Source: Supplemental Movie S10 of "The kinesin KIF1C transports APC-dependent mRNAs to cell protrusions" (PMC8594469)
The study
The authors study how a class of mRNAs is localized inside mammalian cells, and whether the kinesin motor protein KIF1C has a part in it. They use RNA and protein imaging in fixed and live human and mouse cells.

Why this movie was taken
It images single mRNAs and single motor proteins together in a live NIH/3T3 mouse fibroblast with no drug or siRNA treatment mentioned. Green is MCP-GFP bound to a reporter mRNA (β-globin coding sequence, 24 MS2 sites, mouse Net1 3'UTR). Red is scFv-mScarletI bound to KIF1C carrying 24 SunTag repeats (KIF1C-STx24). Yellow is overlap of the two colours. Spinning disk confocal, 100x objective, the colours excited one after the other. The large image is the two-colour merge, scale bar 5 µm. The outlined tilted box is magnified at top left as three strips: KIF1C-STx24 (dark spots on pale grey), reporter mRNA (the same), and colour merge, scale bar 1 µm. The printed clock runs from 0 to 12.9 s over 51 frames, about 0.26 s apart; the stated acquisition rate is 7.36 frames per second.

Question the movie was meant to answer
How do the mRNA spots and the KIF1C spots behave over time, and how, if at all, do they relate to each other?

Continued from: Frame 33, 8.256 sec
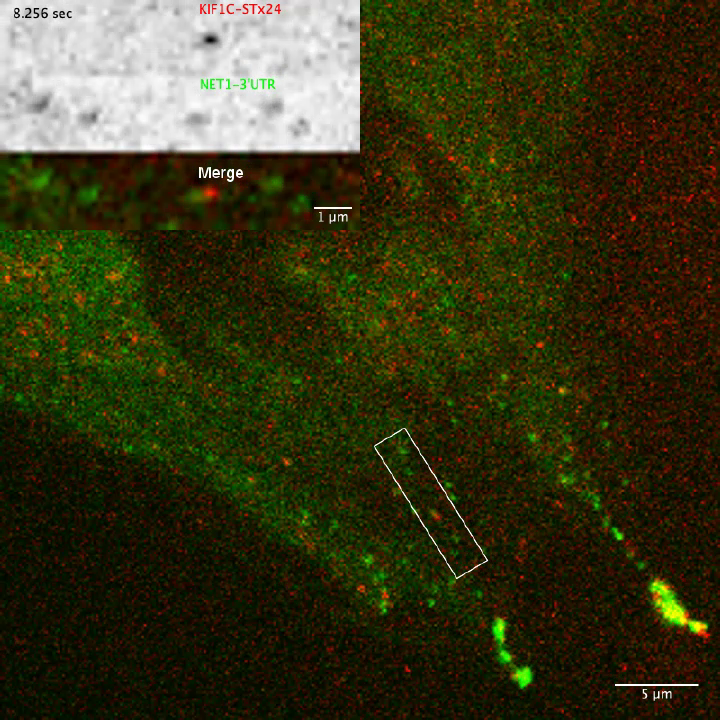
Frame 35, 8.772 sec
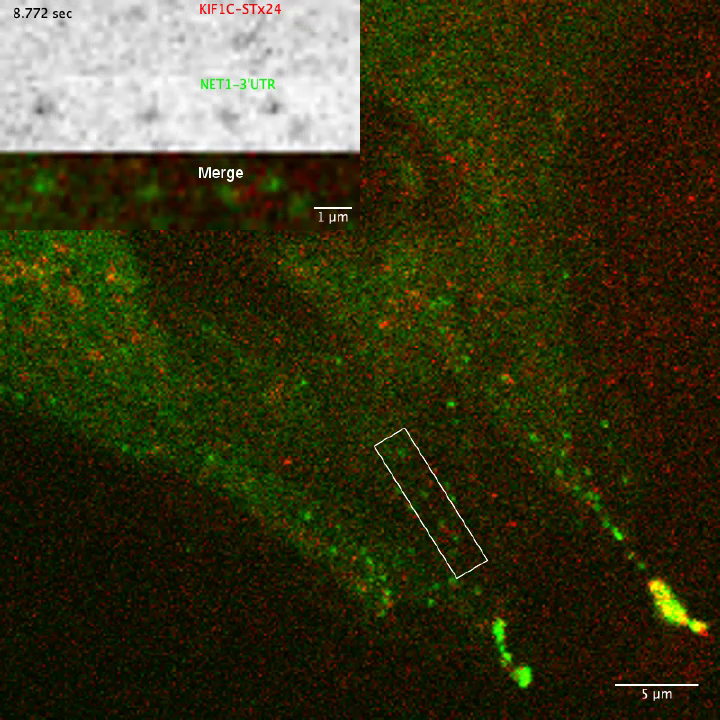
The stretched KIF1C–mRNA pair closes up again, which favours a flexible link over a motor that was letting go. The mRNA jumps about 0.5 µm toward the periphery while KIF1C gains only about 0.2 µm, so the two overlap almost completely. The mRNA then advances another 0.25–0.3 µm. KIF1C fades to a faint smear centred roughly 0.5 µm ahead; fast motion, focus or photobleaching could explain the loss, so continued association is uncertain at this last time point.

The mRNA I called left behind now runs outward as well, about 0.95 and then 0.7 µm, following its earlier 0.7 µm step. I was too quick to favour diffusion: three large outward steps suggest transport, although nearly 3 µm/s is fast for a kinesin and diffusion may contribute. It shows no clear KIF1C, so untagged KIF1C or another motor could be acting. Its inner neighbour, the nearest peripheral mRNA and both tip clusters hold position.

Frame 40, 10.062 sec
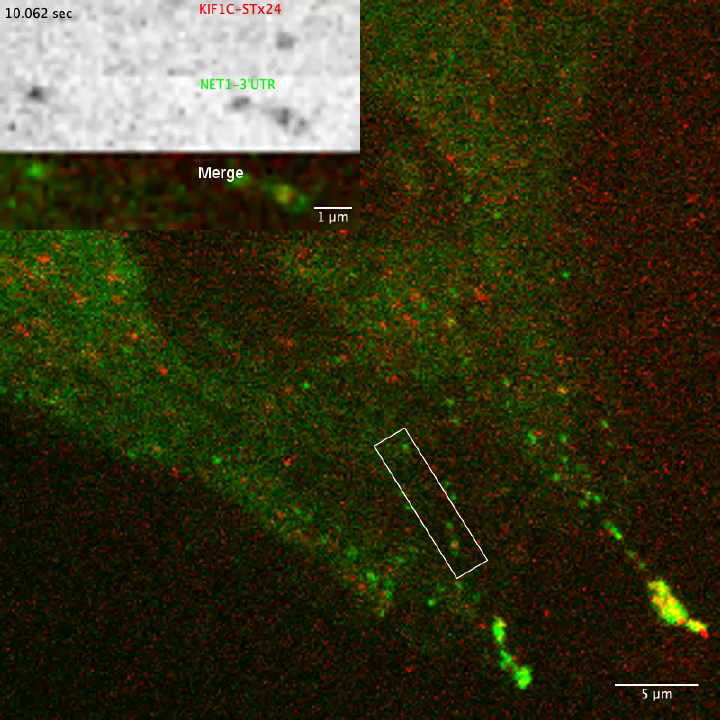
The KIF1C–mRNA complex survives the fading I reported and keeps travelling, so the motor had not left. KIF1C reappears sharply beside its mRNA within 0.26 s. The mRNA closes onto it, and the two then advance together, overlapping almost completely at the end. The mRNA makes five outward steps of about 0.2–0.4 µm, covering roughly 1.5 µm at about 1.2 µm/s. KIF1C barely moves for the first half second, then catches up its share in the later steps, again like a flexible link.

The complex draws level with the nearest peripheral mRNA, briefly cannot be resolved from it, and appears to move past. That mRNA had stayed put, so general cytoplasmic flow is an unlikely driver.

The second runner also takes five outward steps, about 2.4 µm at nearly 1.9 µm/s, which strengthens the case for transport at an ordinary kinesin speed. It still lacks clear KIF1C, so untagged KIF1C or another motor remains possible. Its inner neighbour and both tip clusters make no outward progress.

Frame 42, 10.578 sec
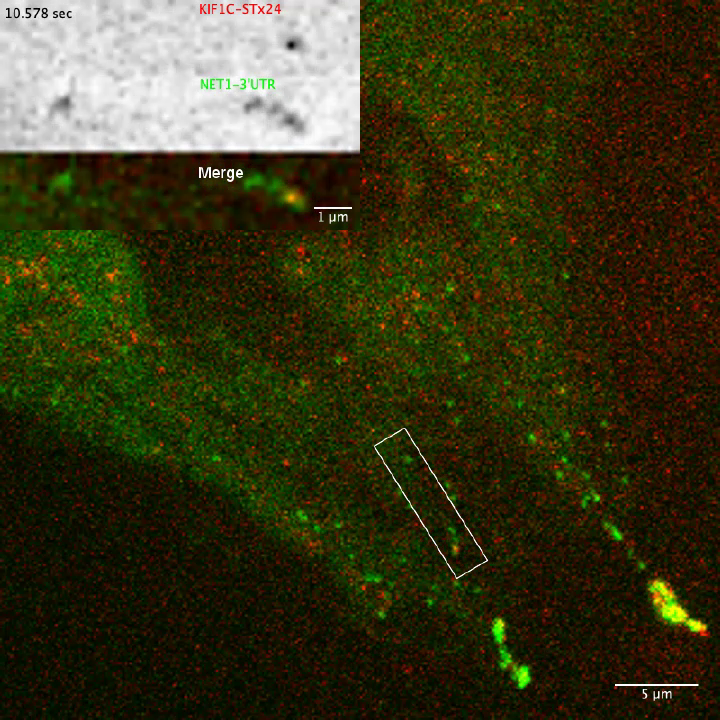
The KIF1C–mRNA complex slows sharply but stays together, and it does so while closing on the outer of the two peripheral mRNAs that have stayed still since the start. KIF1C is nearly still over the first 0.26 s, then moves about 0.25 µm outward, and its mRNA does much the same, overlapping within about 0.1 µm. The stationary mRNA lies only about 0.4 µm ahead at the end and begins to blend with the complex. KIF1C also becomes sharper and stronger, probably because it is moving less or is better focused, which argues against photobleaching as the cause of its earlier fading.

The second runner slows too, gaining only about 0.1 and then 0.25 µm, as it nears the inner stationary mRNA, which reappears between runner and complex at its old position. Both may be meeting a crowded stretch or a shared obstacle, but two steps cannot show that.

The inner neighbour, without evident KIF1C, first spreads in place and then jumps about 0.7 µm outward. Alone, that step could be diffusion or the start of a run. Both tip clusters hold position.

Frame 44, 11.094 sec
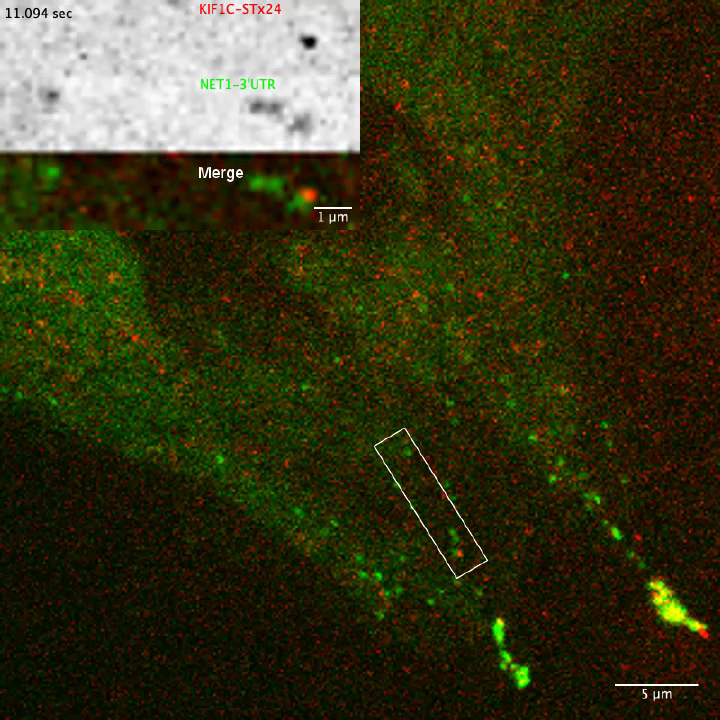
The KIF1C–mRNA complex reaches the place held by the outer stationary mRNA, so two mRNAs now share what looks like one spot. KIF1C takes two outward steps of about 0.2 and 0.25 µm, roughly 0.9 µm/s, and the mRNA signal beside it gains about 0.25 µm in all. At the stationary mRNA's site the signal doubles, to more than twice its earlier level, as expected when the travelling mRNA is added to one already there. The resulting ragged patch, with KIF1C 0.2–0.3 µm beyond its centre, is therefore weak evidence for a stretched link: the stationary particle pulls the apparent centre toward itself. KIF1C also brightens, through better focus or perhaps an additional motor.

The second runner stops, and it and the mRNA just ahead of it stay about 0.5 µm apart without evident KIF1C. The middle mRNA's stillness supports its being the inner stationary one the complex passed.

The inner neighbour holds still, then slips about 0.3 µm back toward the cell body, so its earlier outward jump was probably wandering rather than the start of a run. Both tip clusters hold position.

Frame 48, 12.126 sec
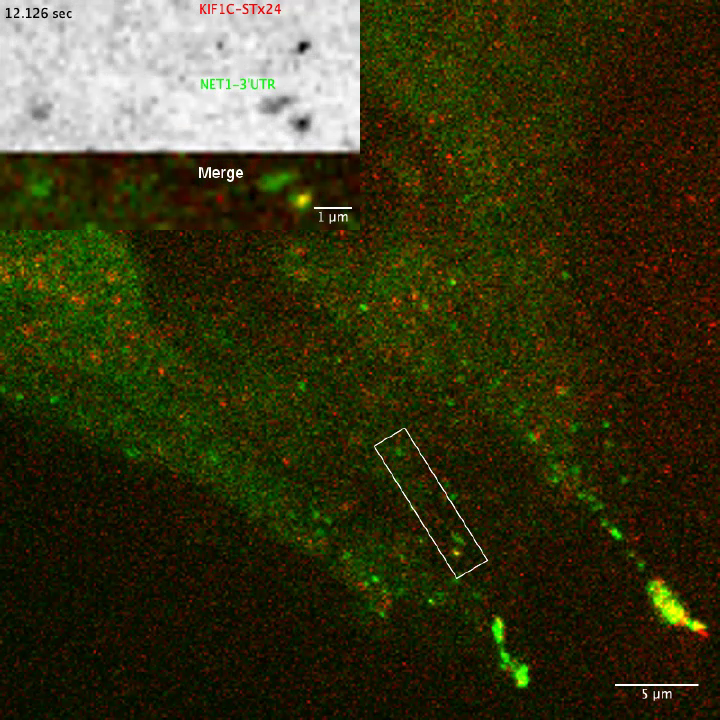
The KIF1C–mRNA complex has stopped, and it has stopped where a stationary mRNA already was, so the pause may reflect a shared anchoring or docking site. Over 1.03 s the joined mRNA spot stays within about 0.1 µm along the box, at the stationary mRNA's old position, and KIF1C settles about 0.15 µm back toward the cell body, over the spot. The mRNA signal stays near three times the stationary particle's earlier level, or about that particle plus the traveller, so both are probably present; which one carries KIF1C can no longer be resolved. Capture at a common site is a guess. A motor stalled by chance beside another mRNA, or off its track but still holding cargo, would look the same. The complex waits about 5 µm short of the nearest mRNA-rich tip.

Just behind it, the second runner and the inner stationary mRNA merge into one brighter spot, then spread again, drifting outward about 0.3 µm without clear KIF1C. Two moving mRNAs have thus each paused beside a stationary one, though two cases could be coincidence. The inner neighbour wanders inward and sideways, then partly back. Both tip clusters hold position.

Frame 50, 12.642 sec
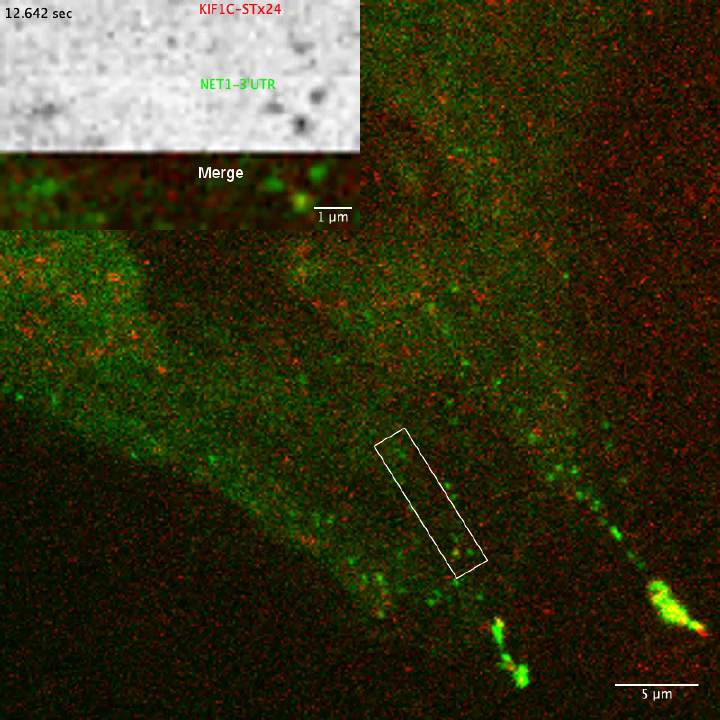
The second mRNA runner resumes its outward travel while the KIF1C–mRNA complex stays paused beside it, so whatever holds the complex is not a barrier to both. From the merged patch, one mRNA separates and takes two outward steps of about 0.5 and 0.4 µm, roughly 1.7 µm/s. It passes about 0.8 µm to the side of the complex and ends roughly 0.4 µm ahead, perhaps on another microtubule. This weakens the shared obstacle I suggested earlier. It still shows no clear KIF1C, and two steps alone could include diffusion. The mRNA left behind barely moves, so the merged patch was probably two unlinked particles, although which one ran is inferred.

In the complex, the mRNA stays within about 0.1 µm. KIF1C dims sharply and spreads, leaving weak signal over its mRNA. Its earlier fading reversed, so focus or noise may explain this, but bleaching or partial motor loss is possible.

The inner mRNA wanders slightly, and both tip clusters hold position.

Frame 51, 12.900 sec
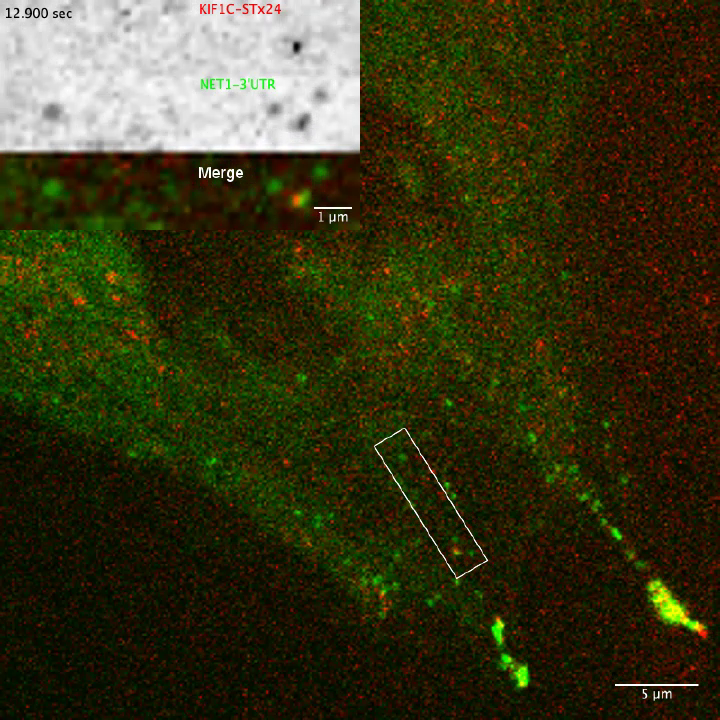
KIF1C is still at the paused complex, so the dimming in the last interval was not loss of the motor. Its signal returns as a sharp, strong spot within 0.26 s, which makes focus or noise more likely than bleaching or detachment. KIF1C lies about 0.1–0.2 µm toward the cell body from the mRNA signal, which has elongated without moving outward. That signal probably still holds two mRNAs, the traveller and the one that was stationary there, so this small offset says little about how motor and cargo are arranged.

The second runner, still without clear KIF1C, gains less than 0.1 µm and stops beside the complex, so its resumed outward travel was only a short burst. The mRNA behind it and both tip clusters hold position.

Across the movie, one mRNA and KIF1C shared several micrometres of outward travel, which strongly suggests motor-driven transport; a flexible link is plausible but less certain. This is one pair, however, and co-travel alone does not prove that KIF1C supplies the force. The movie also holds the opposite case, in which KIF1C left a stationary mRNA near the KIF1C-rich tip.

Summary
Fibroblasts are known from other work to send Net1-3'UTR mRNAs into protrusions, and KIF1C walks toward microtubule plus ends, which mostly point outward. Here, two protrusion tips hold dense mRNA clusters that stay in place throughout; one is also rich in KIF1C. Between the cell body and a tip, one mRNA overlaps KIF1C from 0 s. The pair advances about 1 µm by 1.0 s, then lingers and wanders sideways beside a second mRNA until about 4.4 s. It then travels roughly 6 µm outward by 10 s, averaging about 1 µm/s with bursts near 1.5–2 µm/s. Motor and mRNA separate by up to about 0.45 µm and close again. The pair slows from 10.1 s and by about 11 s stops on the site of a stationary mRNA, where the signal rises to about that of both particles; KIF1C is still there at 12.9 s. A second mRNA without detectable KIF1C runs outward from about 8 s and pauses beside another stationary mRNA. Those unmoved mRNAs argue against bulk flow. Near the KIF1C-rich tip, KIF1C leaves a stationary mRNA at about 2–3 s and joins the tip cluster alone.

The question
The movie answers partly. It clearly shows one mRNA and one KIF1C spot staying associated through movement and pauses, covering nearly 8 µm in 12.9 s (0.000, 3.612, 6.708, 10.062 and 12.900 s). The travel from about 4.4 to 10 s is outward, sustained and too directional for simple diffusion. This strongly supports KIF1C travelling with the mRNA. It does not prove that KIF1C supplies the force; in other work, depleting KIF1C reduces the long, directed runs of a NET1 reporter (PMC12002053). Such pairs are uncommon here: in the cell body only about 8% of detected KIF1C spots overlap an mRNA spot, against about 4% expected by chance, and several mRNAs lack detectable KIF1C. Overlap alone is not transport, as the motor that left its mRNA near the tip shows. Identities are uncertain where mRNAs merge, including at the final stop, and alternating colours blur small offsets.

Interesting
1. An mRNA without detectable KIF1C runs outward at about 2 µm/s (8.3–10.1 s). Averaged over its run, it carries no tagged KIF1C signal above background, while the paired mRNA carries a strong one. Untagged KIF1C or another kinesin could move it. I am confident of the run and of the missing tag, not of which motor acts. Tag endogenous KIF1C, then deplete it and count remaining runs.

2. Both travelling mRNAs pause where another mRNA had sat still (about 11–12 s). Shared anchoring sites could explain this, but two cases may be chance, and one mRNA soon moved on. My confidence in the merging is good, in the anchoring low. Map where many runs stop relative to stationary mRNAs and to microtubule ends.

3. KIF1C and its mRNA repeatedly separate and rejoin (4.9–6.2 and 8.3–8.8 s). A flexible adaptor or a larger shared carrier could allow this. My confidence is low to moderate: the motor's average lead, about 0.15 µm, is what the delay between colours would give at this speed. Image both colours simultaneously and swap their fluorophores.

4. The two tips differ: one is rich in KIF1C, the other mostly mRNA. In the rich tip, KIF1C reaches beyond the mRNA at the outermost end from the start, and the difference grows because mRNA signal there falls more than KIF1C signal does (0.000 against 12.900 s). mRNA may be anchored independently of the motor after delivery; the cause is a guess. Photobleach each signal at the tips to compare turnover, and acutely remove KIF1C after mRNA has accumulated.

